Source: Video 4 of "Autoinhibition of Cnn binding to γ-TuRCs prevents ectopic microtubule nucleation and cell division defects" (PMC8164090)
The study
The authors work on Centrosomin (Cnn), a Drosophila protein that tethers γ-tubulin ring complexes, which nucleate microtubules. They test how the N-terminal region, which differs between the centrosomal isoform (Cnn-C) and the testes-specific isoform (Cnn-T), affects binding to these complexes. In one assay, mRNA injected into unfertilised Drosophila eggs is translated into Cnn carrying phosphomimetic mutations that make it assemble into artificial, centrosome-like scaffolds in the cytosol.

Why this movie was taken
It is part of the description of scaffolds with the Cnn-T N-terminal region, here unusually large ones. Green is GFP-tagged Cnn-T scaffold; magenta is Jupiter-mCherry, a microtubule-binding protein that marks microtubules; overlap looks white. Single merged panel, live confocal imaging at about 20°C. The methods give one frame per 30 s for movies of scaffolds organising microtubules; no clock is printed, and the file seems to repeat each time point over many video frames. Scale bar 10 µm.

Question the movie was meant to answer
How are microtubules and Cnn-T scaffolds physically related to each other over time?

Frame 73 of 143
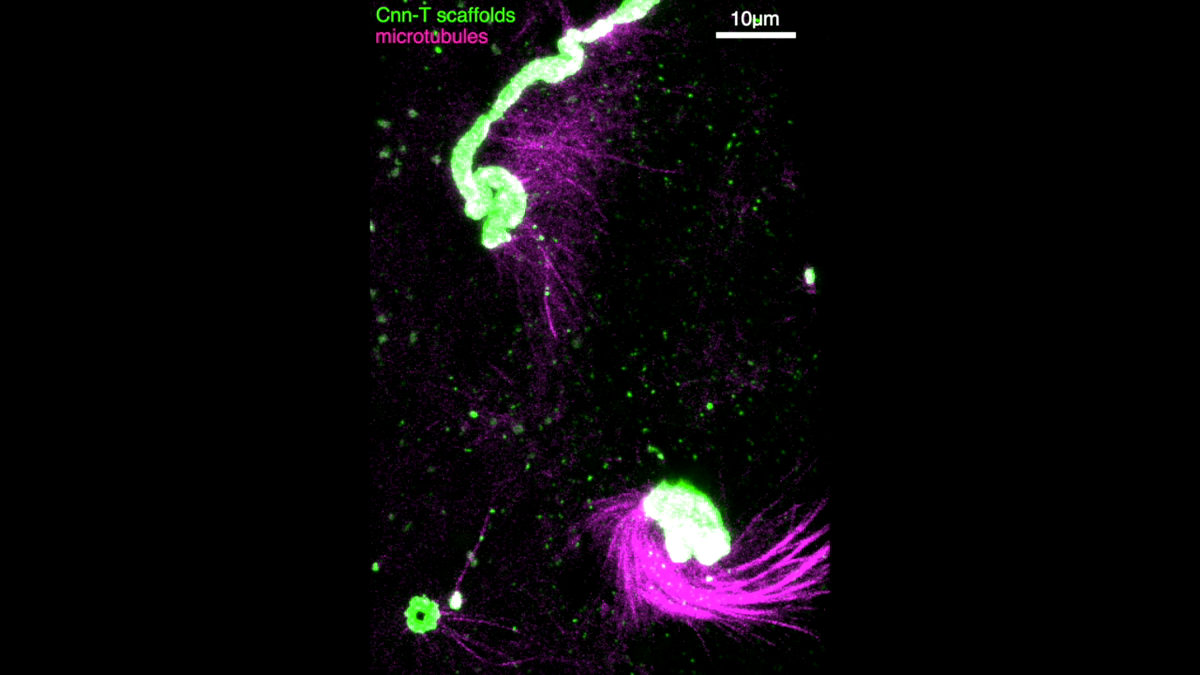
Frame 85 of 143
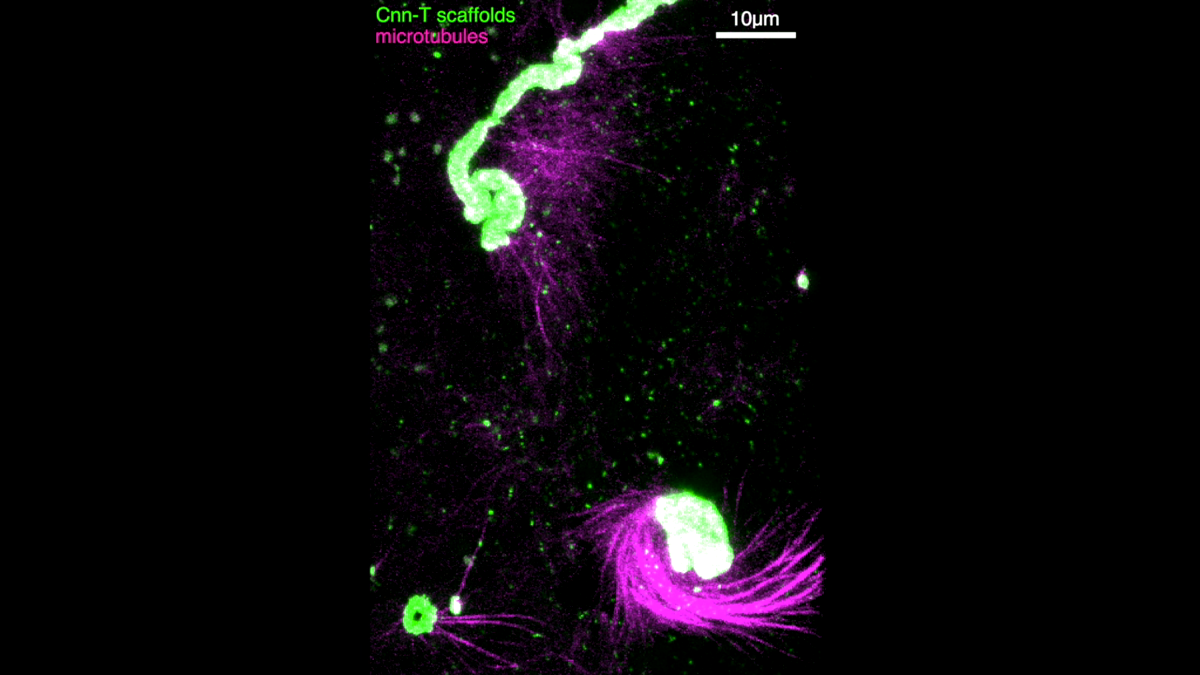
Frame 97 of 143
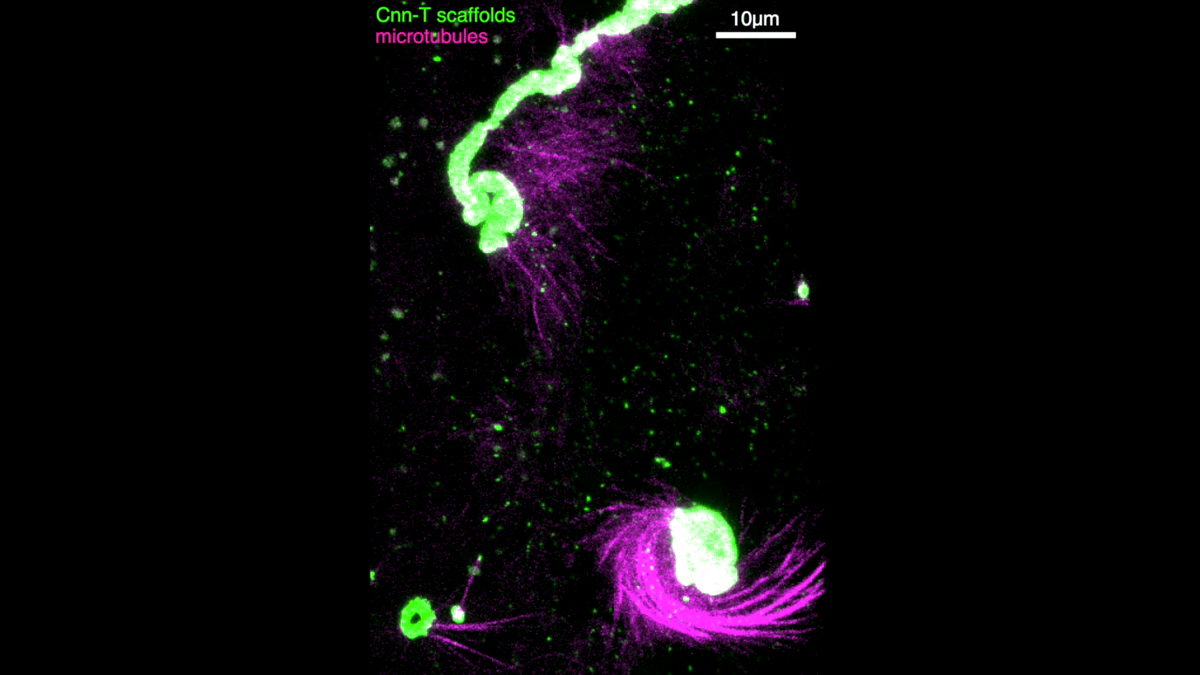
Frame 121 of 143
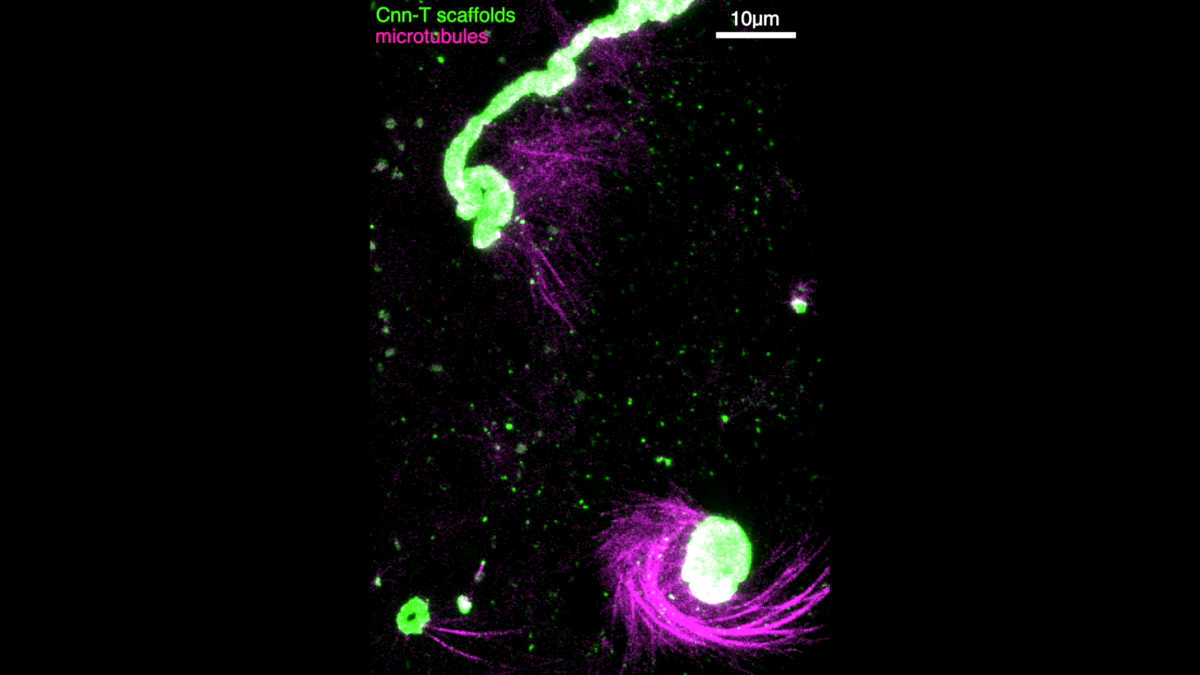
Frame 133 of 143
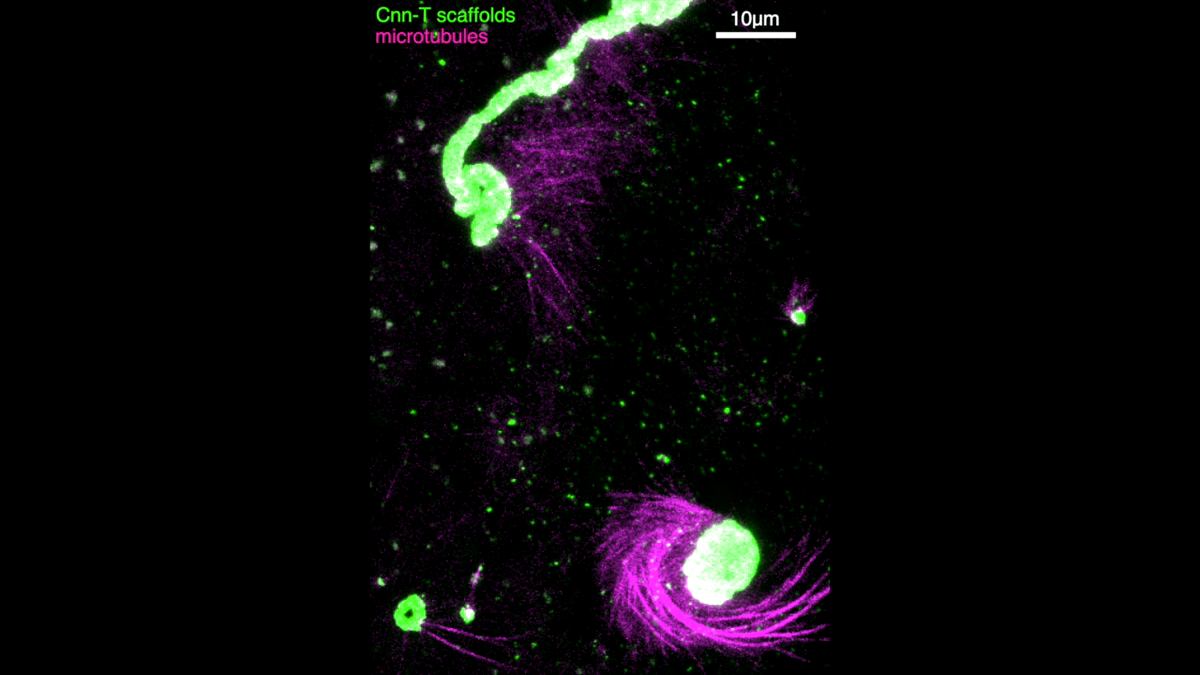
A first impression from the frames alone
Rotation speeds up as the array stops following, and a one-sided brush becomes a wound spiral. Seen: the mass turns clockwise in every interval and turns fastest at the end. From frame 97 the plume near the scaffold swings only about half as far, and the far ends stay put. The array's angular extent grows as a fan opens at the leading corner and an arc wraps beneath the mass. Established: in Stokes conditions speed tracks instantaneous torque over drag, so faster turning needs more torque or less resistance. Inference: tangentially bent microtubules could give motors or polymer pushing a longer lever arm, so winding would feed rotation. Alternatively, microtubules slip or detach and a tether is released. This is a possible spontaneous symmetry-breaking route from a lopsided aster to a rotor, and the notes do not treat it as feedback.

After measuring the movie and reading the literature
Spinning protein clump winds up its attached microtubules
In one giant artificial Cnn-T scaffold, the clump turned about 135° over 12 time points and sped up, while three specks inside its microtubule array kept turning nearly with it and the outer array lagged into a spiral; the cause was not tested.

What could not be tested comes first: nothing here identifies the force that spins the scaffold. That would need raw z-stacks, cutting or motor inhibition, and more scaffolds. All of the following is one scaffold in one movie, at 12 real time points.

A giant Cnn-T scaffold with microtubules on one side turns clockwise in 11 of 11 intervals, about 135° in total. Ellipse axis, mask registration and internal texture all show it turning faster at the end: roughly 10° per interval at first and 14-18° on average after frame 97. The object is saturated and rounds up, so the last value (15-21°) is uncertain and tipping may contribute.

The first reader saw the plume stop following. The plume's average angle does: near the scaffold it swings 60° up to frame 73, as the scaffold does, but only 12° against 53° after frame 97. The material inside it behaves differently. Three of three puncta followed by hand turn 132° in all and still turn 15-17° per interval at the end. Without linking, array puncta turn 72-79% as far as the scaffold late on. So the near array is largely carried along, not left behind. Some slip remains possible: that shortfall is real, one puncta spacing shrinks by a fifth, and filament patch matching gives only 4-8° per interval at 62-80 px, although it cannot see motion along filaments. Farther out the array lags from the start, and distal bundles shift about 5.5 µm before nearly stopping after frame 109; many leave the field. Inner turning with outer lag would wind the array, as seen.

Timing does not settle cause. Puncta rotation climbs from early on, but the scaffold's own rate is flat until frame 85 and rises about when the plume angle lags. Meanwhile translation peaks at 2.3 µm per 30 s, then falls to about 0.75, and the pivot moves inside the body. Travel may be giving way to spin, so faster turning need not mean more drive. Feedback is untested. Dimming of the array is matched by the ribbon plume and cannot be read as lost tethers.

None of the four other movies shows winding; one has a comparable scaffold, and it simply travels. The paper already says giant scaffolds rotate and drag their microtubules, as evidence of anchoring; Fig. 3 does not show it. The puncta broadly support that reading. Spirals of pinned, driven filaments are known from simulation. What is left is kinetics of one known event.

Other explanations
Contributors may overlap, so figures need not sum to 100%.
1. Gross slip or detachment frees a tether and causes the speed-up (about 15%). For: plume angle lags; scaffold speed rises at about that time; unlinked puncta fall 21-28% short; patch matching is low. Against: linked puncta still turn 15-17 deg per interval. Partial slip is not excluded.
2. Winding feeds back on torque (about 20%, untested). For: extent and spin rise together. Against: two rising trends in one object cannot show cause; whole-body speed falls late (assuming a 40 px radius).
3. Fewer tethers or lower drag (about 20%). For: saturated array fraction falls 0.31 to 0.10. Against: the ribbon plume also dims, 66 to 38, so bleaching or global loss can explain it.
4. Tipping or shape change makes much of the last rise (about 25%). For: rounding, lost notch, texture 15 vs 19-21 deg. Against: the puncta also speed up.
5. Bulk swirl (under 10%). Against: correlation of puncta outside the array lies within 4 deg of zero in 24 of 33 band-intervals, though a single bright doublet weighs heavily and the 75-95 px band is unreliable (5 of 11); doublet angle changes by only about -11 deg.
6. Stage drift (under 3%): would not rotate one object; left-side puncta move 0-4 px per interval.

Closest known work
Nearest: PMC8164090 (source, opened), which reports the same scaffold rotating and dragging its microtubules. Left as new: only the measurements - the speed-up, the outer lag and winding, the near-array puncta, and the fall in translation - in 1 scaffold.
PMC12056559 (opened in part): simulated single pinned actin filaments on motor beds bend into spirals and rotate; shares a bent, pinned filament; differs in having known motors and no free scaffold.
PMC10911390 (opened in part): Drosophila explant asters positioned by microtubule-dependent pushing; no aster rotation in the passages read.
PMC10497398 (opened in part): later paper on Cnn and gamma-tubulin complexes; no rotating scaffold in the passages read.
PMC7616086 (abstract opening only): swirling instability of a microtubule bed in oocytes; a streaming flow rather than a rotating scaffold.
PMC7759381 (abstract opening only): aster and cytoplasm co-movement; no rotation mentioned.

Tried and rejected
Filament patch matching: 4.0-8.1 deg late at 62-80 px, which runs against my reading; blind along tangential filaments and near or below zero close to the mass in four of 11 intervals, so not decisive. Puncta correlation at 75-95 px: unstable peaks (-24 to 16). Puncta angle about the moving mass centre: peaks near 20 deg at frames 73-97, ahead of the mass, because the centre itself moves; replaced by the triangle's own rotation. Phase-correlation drift on moving objects: mixes motion with drift. Array brightness: saturated and dimming everywhere. My first draft's claim that speed-up clearly precedes the lag is withdrawn: it holds for the puncta, not for the scaffold itself. 'Rigid' is also withdrawn, because spacing shrinks.

